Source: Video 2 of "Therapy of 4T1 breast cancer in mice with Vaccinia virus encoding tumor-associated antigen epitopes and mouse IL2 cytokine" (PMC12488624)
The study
The authors build oncolytic vaccinia viruses encoding mouse IL2, with or without a secreted fusion of four SPARC/gp70 epitopes, give them intravenously to 4T1 tumour-bearing BALB/c mice, and test the T cells of those mice.

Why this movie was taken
It belongs to the co-culture assay. N2C mouse mammary carcinoma cells expressing eGFP (green; targets, about 1,000 per well) are cultured with unlabelled CD8+ T cells purified from spleens of virus-injected mice (about 4,000-5,000 per well), with anti-CD28 antibody. The experiment compared T cells from mice given virus with IL2 only or IL2 plus epitopes, each with or without added peptide mixture. There is no caption and one panel; which condition is shown is not stated. IncuCyte S3 images, green fluorescence over transmitted light; field 1.75 x 1.29 mm, scale bar 500 µm. Printed clock: 0 h in the first frame, 2 d 12 h (60 h) in the last. Methods state scans every 4 h, but the frame count may suggest about 1 h.

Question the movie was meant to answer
How do the green tumour cells behave over time in the presence of these CD8+ T cells?

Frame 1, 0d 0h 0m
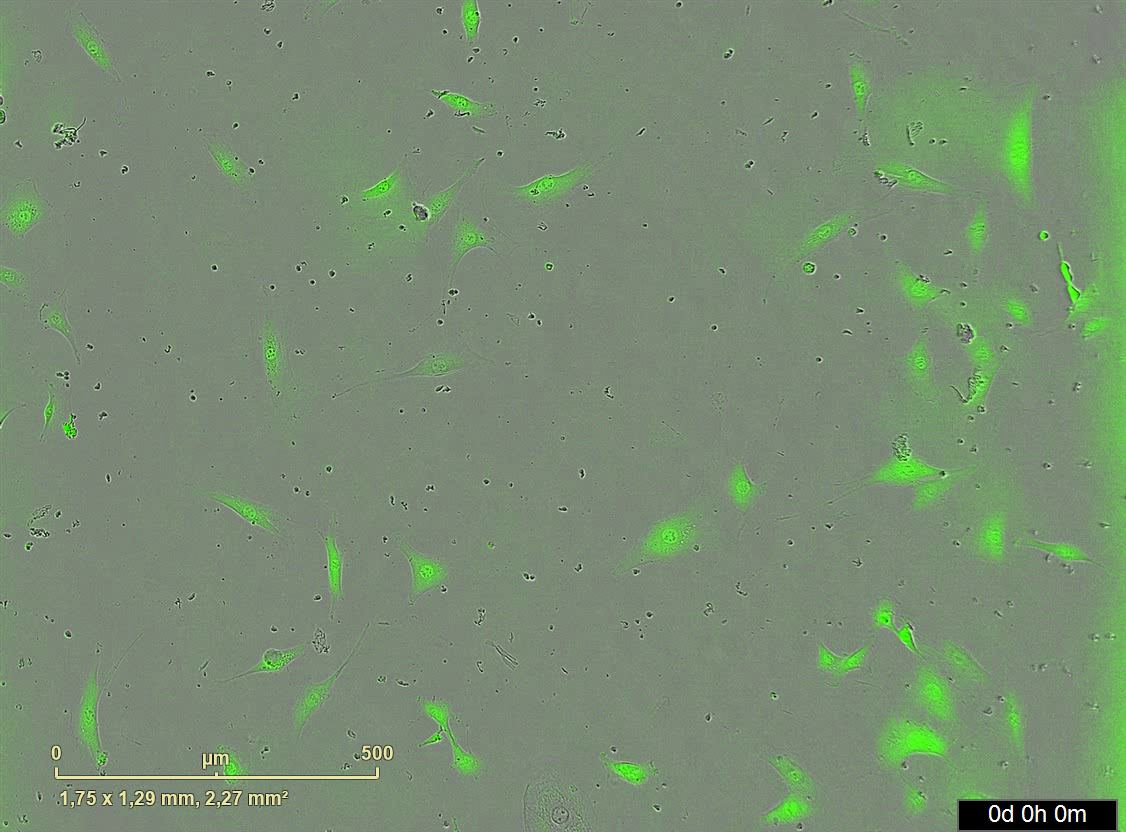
The culture pairs N2C mammary carcinoma cells, which make cytosolic eGFP, with CD8+ T cells from virus-treated mice, added at roughly four or five per target. A CD8+ T cell normally scans peptides held on a target's MHC class I. If its receptor matches, it forms a synapse and releases perforin and granzymes, and it can also secrete interferon-gamma; here anti-CD28 supplies costimulation. The experiment asks whether the vaccinated T cells recognise these tumour cells, probably through SPARC or gp70 epitopes, strongly enough to kill them or hold back their growth. A target that loses membrane integrity should leak its eGFP, whereas surviving cells should stay bright and divide.

At the start, the tumour population looks healthy and sparse. Several dozen cells are attached, spindle-shaped or polygonal, with long processes, and many show intact nuclei. A few close pairs are probably recent sisters, which would mean the cells are already cycling. One large spread cell carries little or no eGFP, so fluorescence may not count every adherent cell.

The small dark bodies scattered between the targets probably include the T cells, mixed with debris; some clumps touch tumour cells, but contact alone does not show recognition. The few small, bright, rounded bodies may be dying or detached cells. Widespread killing is not evident.

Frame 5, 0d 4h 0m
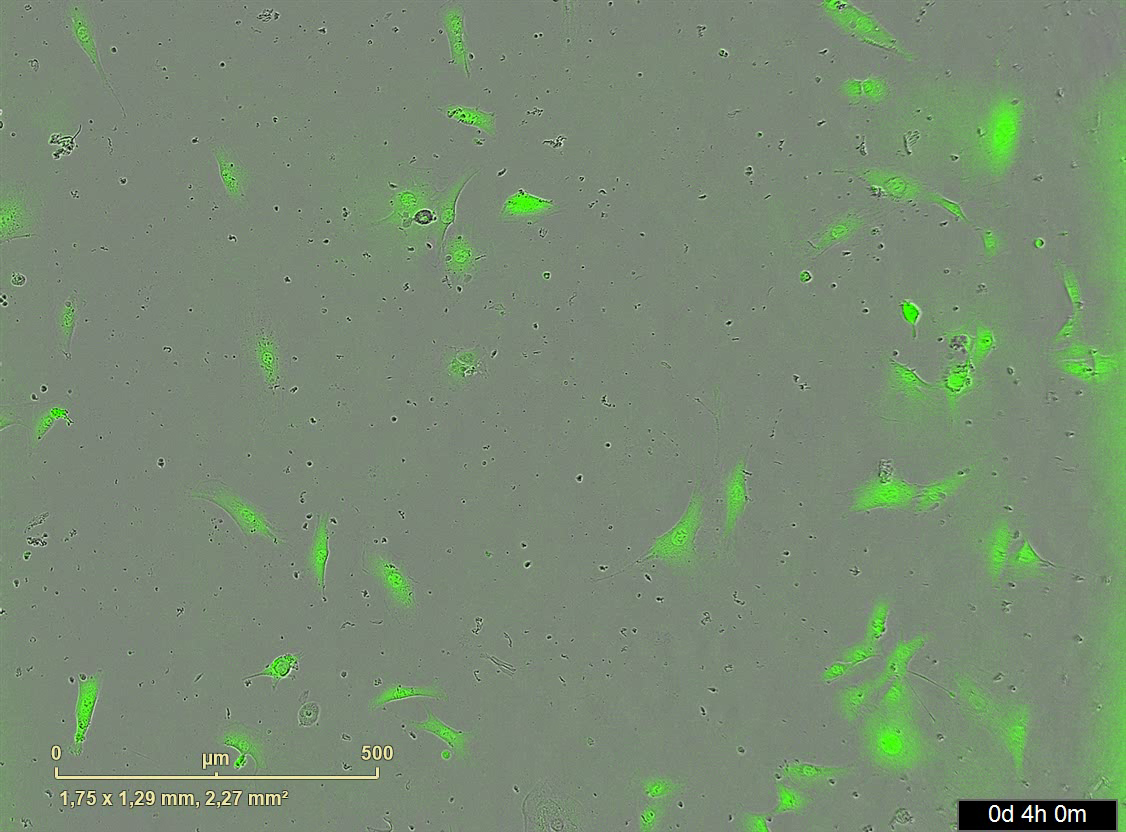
The tumour cells are still cycling and crawling, so the CD8+ T cells have not imposed any general cytotoxic effect in these four hours. In the lower-right cluster, a spread N2C cell contracts and brightens by 1 h, is two bright cells by 2 h, and both have flattened and dimmed by 3-4 h. Two cells farther up that side also round up at 2 h; the upper one is clearly a pair by 3 h. The brightening therefore most likely reflects eGFP packed into a thicker mitotic cell, not more expression, so bright rounding alone is not a sign of death.

Two cells take the opposite path. A spindle cell beside the lower-left group thins, rounds up bright by 3 h, and by 4 h only a granular, almost eGFP-free body remains. Below the lower-right cluster, a spread cell is a bright sphere at 2-3 h and a similar ghost at 4 h. Both fit membrane rupture, possibly by perforin and granzymes, but spontaneous or mitotic death would look similar. Dark clumps stay attached to other targets that remain spread and bright, so contact there has not produced visible lysis.

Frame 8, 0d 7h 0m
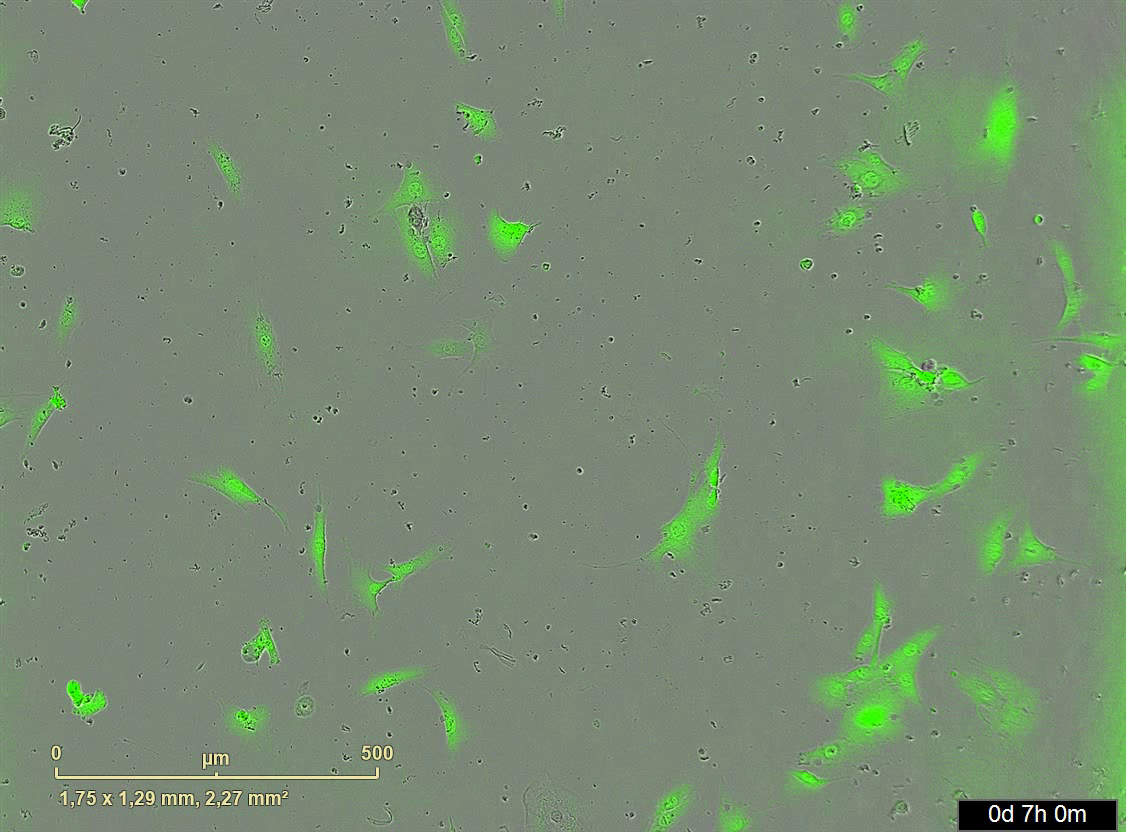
The N2C cells keep dividing, and none clearly loses its eGFP in these three hours, so there is still no visible sign of CD8+ T-cell killing. The clearest division is in the lower-left group: a spindle cell becomes two bright rounded daughters by 5 h, which flatten and then pull apart with new processes by 7 h. Nearby, a cell carrying a large pale round body, perhaps a vacuole or an engulfed cell, rounds at 5 h and is two bodies by 6 h, so the inclusion does not stop it dividing. Nearer the corner, another cell rounds up for at least two frames and ends as two bright lobes, probably daughters still re-spreading.

A cell in the upper middle rounds up at 5 h, shows a crease across it at 6 h, and is one broad bright body by 7 h. It may be two daughters still pressed together, although a contraction or failed division is possible. Rounding is not always mitotic: a spindle cell near the centre contracts at 6 h and then elongates again, probably an actomyosin contraction during crawling.

On one right-hand target, a dark clump seems to disperse into granules over the cell, which stays bright and attached. The eGFP-poor body from 4 h remains inert, consistent with death.

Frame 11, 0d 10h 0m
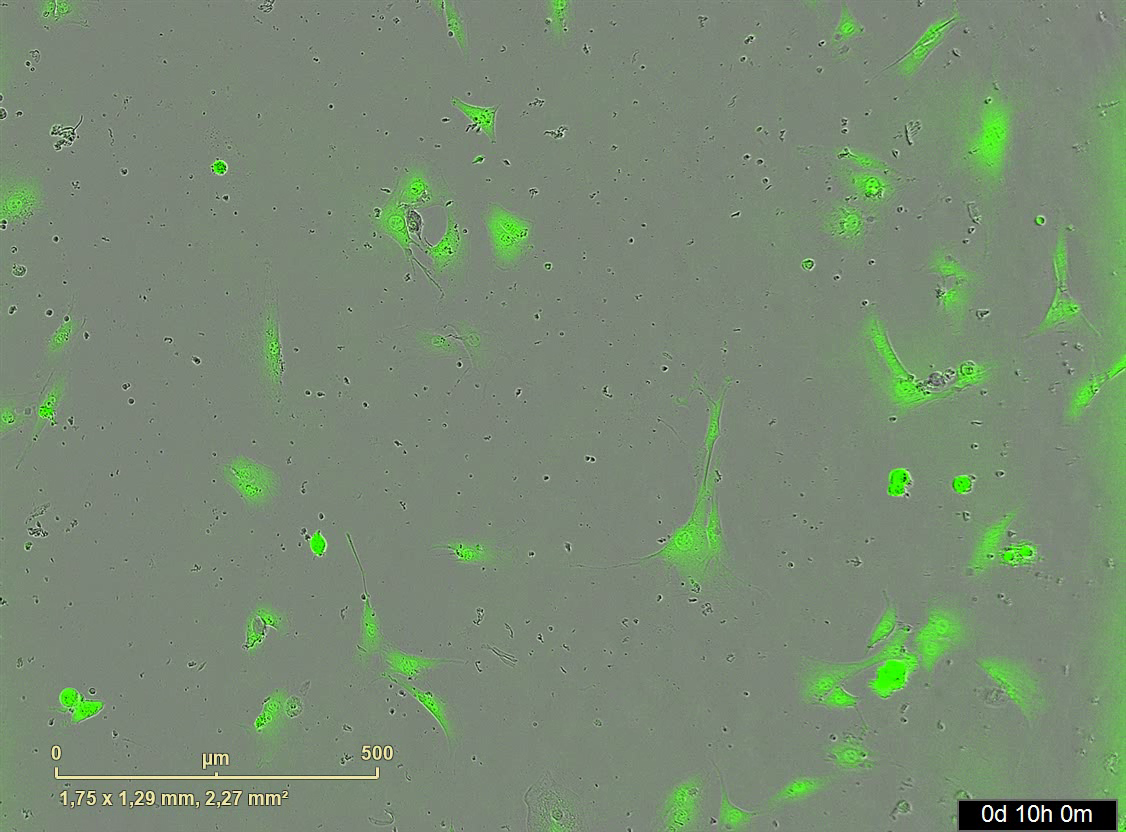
The tumour population is still dividing, but a few cells now appear to be dying, so loss and growth run side by side. A small bright spindle cell on the upper right loses its eGFP between 7 and 8 h, leaving a faint ghost, as expected if its membrane ruptured. Near the lower-right cluster, a granular, eGFP-poor body appears beside a bright cell by 8 h; it may be a second lysed cell. On the upper left, a spindle cell shrinks to a small sphere by 8 h and is still round at 10 h, longer than most earlier roundings, suggesting death or mitotic arrest with the membrane still intact.

Others probably divide: a left-hand cell becomes two-lobed at 8 h and re-spreads, though separate daughters are unclear. On the right, neighbours round up in succession into bright lobes that could be mitotic or apoptotic; re-spreading would decide. A cell beside a persistent dark clump rounds and then flattens again, so contact has not clearly killed it. Nothing yet ties these losses to CD8+ T cells.

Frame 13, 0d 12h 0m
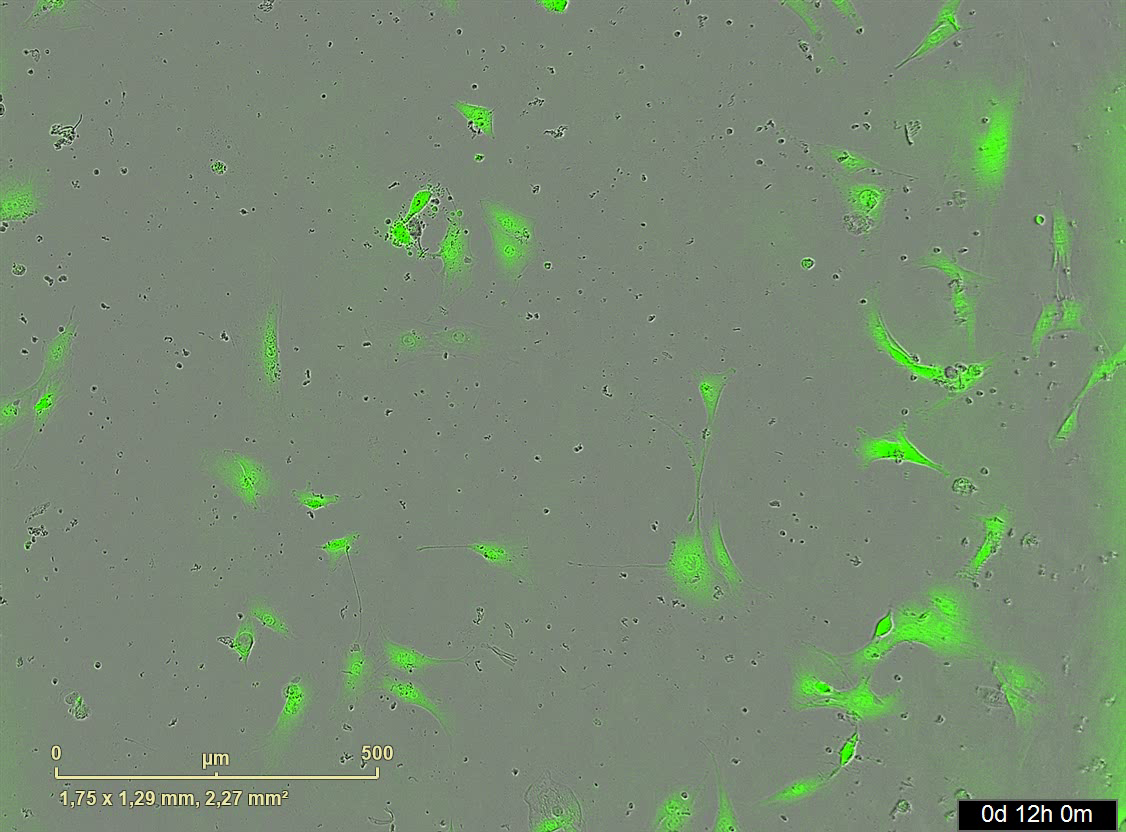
Deaths among the N2C cells are now clear, although others still divide. Four rounded bodies lose their eGFP between 10 and 11 h, leaving granular ghosts: the upper-left sphere, one right-hand sphere, a lobed body nearby, and the lower-left corner pair. I had called that pair probable daughters; whatever their origin, they died. The upper-left sphere stayed bright for hours before emptying, which suits apoptosis followed by membrane failure. An upper-right cell goes faster, from spread to contracted to an eGFP-poor body within two hours. Granzymes could drive either course, but so could spontaneous or mitotic death.

Left of centre, a rounded cell becomes two joined bodies by 11 h and two re-spread daughters by 12 h. The broad upper-middle cell that rounded at 5 h now shows two nuclei and, by 11 h, a border between two cells, so it had divided and its daughters had stayed pressed together. A right-hand rounded cell and the large bright one in the lower-right cluster also re-spread.

Around the upper-middle dark clump, two targets contract and look beaded. This is the best candidate for T-cell attack so far, but the clump's identity remains uncertain and the targets still hold their eGFP.

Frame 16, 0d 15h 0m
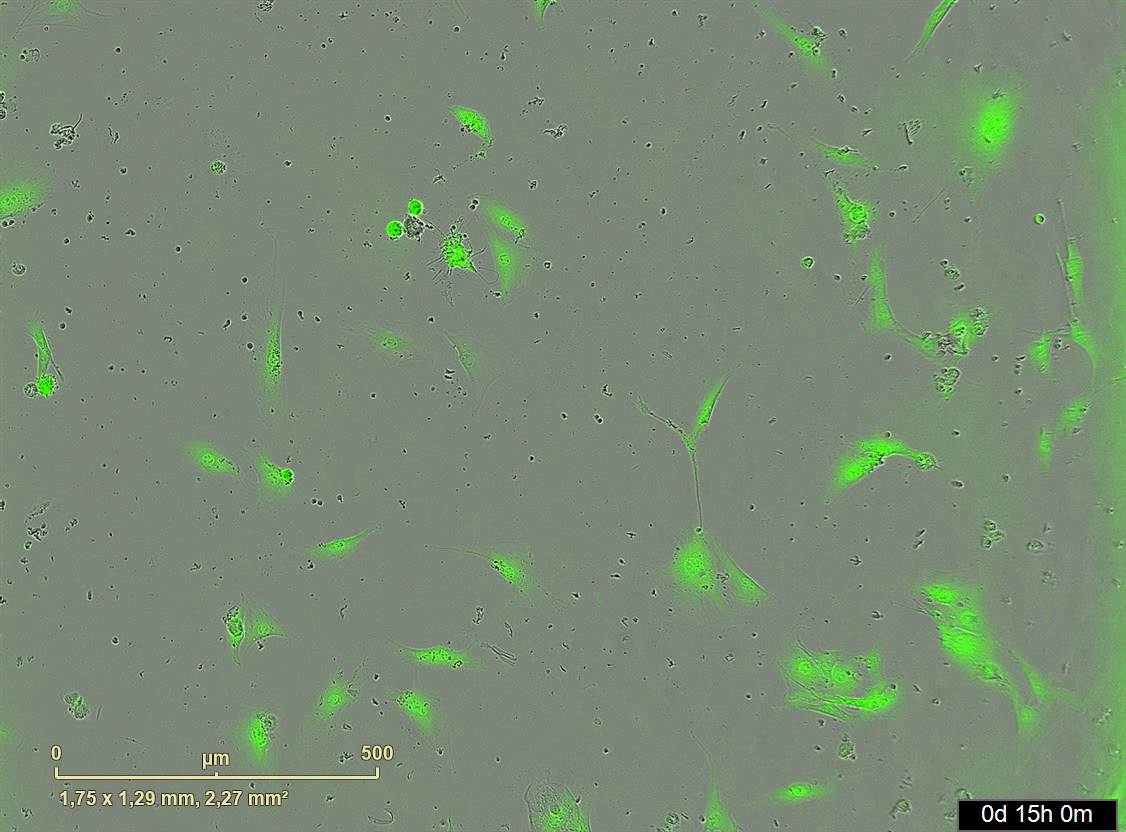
Killing-like loss is speeding up: at least five N2C cells or cell fragments empty of eGFP in three hours. A spread right-hand cell contracts into two bright lobes by 13 h, one empties by 14 h, and the other is a granular ghost by 15 h. That shrink-then-leak sequence fits apoptosis ending in membrane failure. The bright contracted spindle below the lower-right cluster, a rounded cell at the bottom edge, a left-hand sphere and a body beside the right-hand clump also empty.

Around the upper-middle dark clump, the two beaded targets become small, still bright spheres, and a third neighbour shrinks onto spiky retraction fibres. This clustering suggests a local cause, but the granular clump has not left its place since the start, so it may be dead material rather than T cells.

Left of centre, one apparent cell resolves into two separating cells, probably sisters. A slender neighbour, born at 11-12 h, then collapses against one of them at 14 h and is a small bright ball on it by 15 h, possibly the start of engulfment.

Killing is selective or incomplete: the lower-right cluster stays spread, and a clump-bearing upper-right cell contracts and re-spreads.

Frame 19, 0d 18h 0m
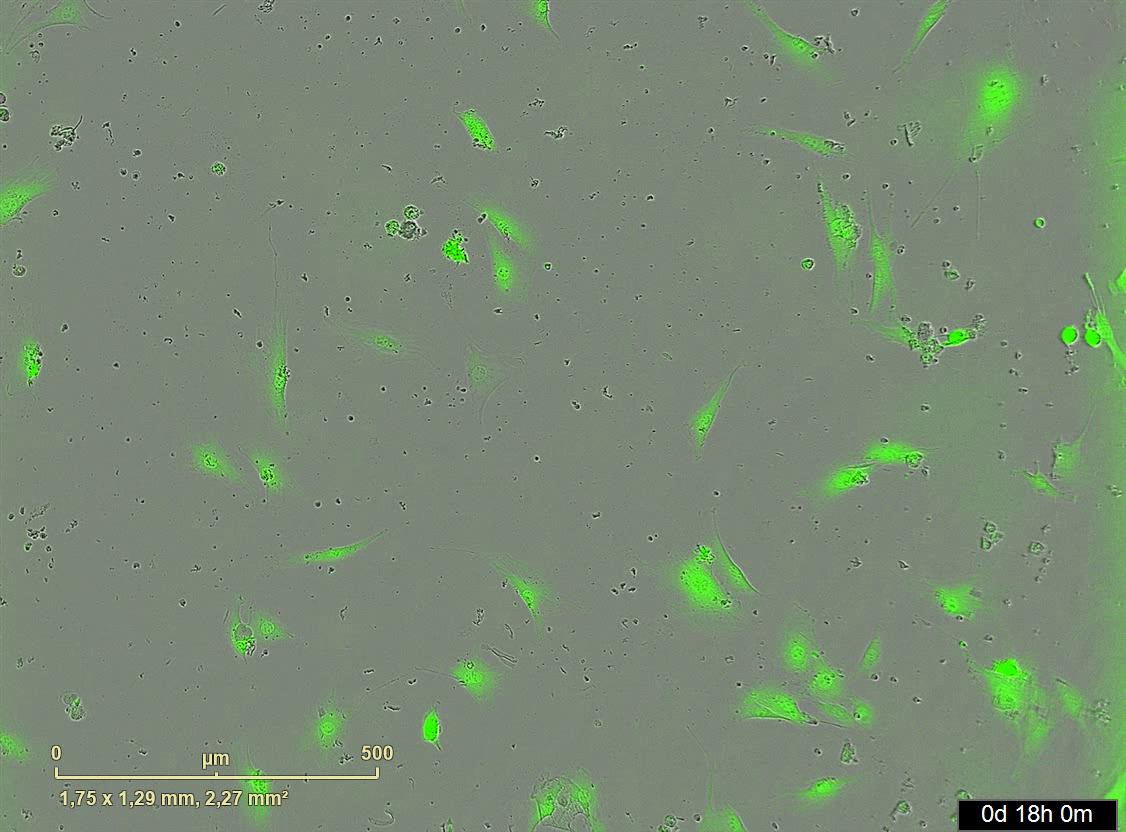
Loss of N2C cells continues but has slowed: only the two spheres beside the upper-middle clump clearly empty, both between 15 and 16 h. Their course from beaded contraction to small bright spheres to granular ghosts fits apoptosis followed by membrane failure. Their spiky neighbour contracts further but keeps its eGFP, so its membrane is probably still intact. My "speeding up" now looks more like a burst than a steady rise. Local CD8+ T-cell attack remains possible, but no synapse can be identified and the clump stays put.

Left of centre, the bright ball from 15 h sinks into its neighbour's outline by 16 h, and by 17 h only dark granules mark the place. The neighbour has probably engulfed it, so some deaths may leave no free ghost.

Beside the right-hand clump, a target condenses by 16 h and stays compact and bright, perhaps early in the same death program. Near the centre, a long thin tether vanishes between 17 and 18 h, while a bright beaded knot appears on the large cell at its base, probably a retracted process or a collapsed slender cell.

Many targets resist: two clump-bearing cells on the right stay bright as they separate, and the lower-right clusters loosen as their cells crawl apart. Fresh roundings at 18 h, including two spheres near the right edge, could be mitotic or dying.

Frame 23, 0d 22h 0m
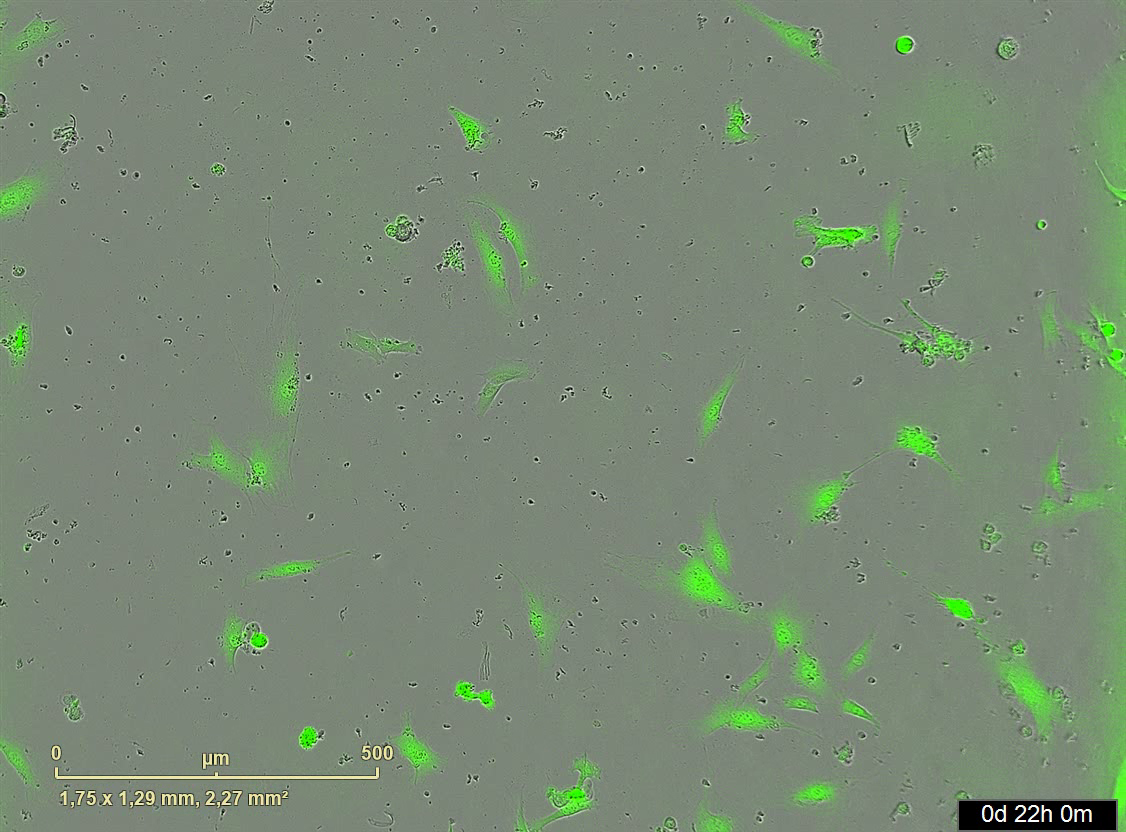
Loss of N2C cells picks up again and now reaches the lower-right cluster I had described as surviving. There, a sphere loses its eGFP between 19 and 20 h, and two more contracted bodies become granular by 22 h. The spiky cell by the upper-middle clump and the compact target by the right-hand clump both empty by 19 h, completing the apoptosis-like course. Three neighbours of the upper-middle clump have now died, so they probably share a local cause, but the clump is immobile and could itself be a dead cell; no T cell can be assigned.

The large upper-right cell rounds within an hour and empties between 20 and 21 h with no obvious clump attached; failed mitosis is as plausible as T-cell killing.

Survivors still divide: two dim neighbours left of centre round in turn, one at 20 h and the other by 21 h, and each is two re-spreading cells by 22 h. A lower-middle sphere becomes a bright doublet, probably in cytokinesis. Proliferation therefore partly offsets death. Beside the damaged lower-right cluster, another cell condenses by 22 h, leaving beaded remnants of its processes but keeping its eGFP, so its fate is open.

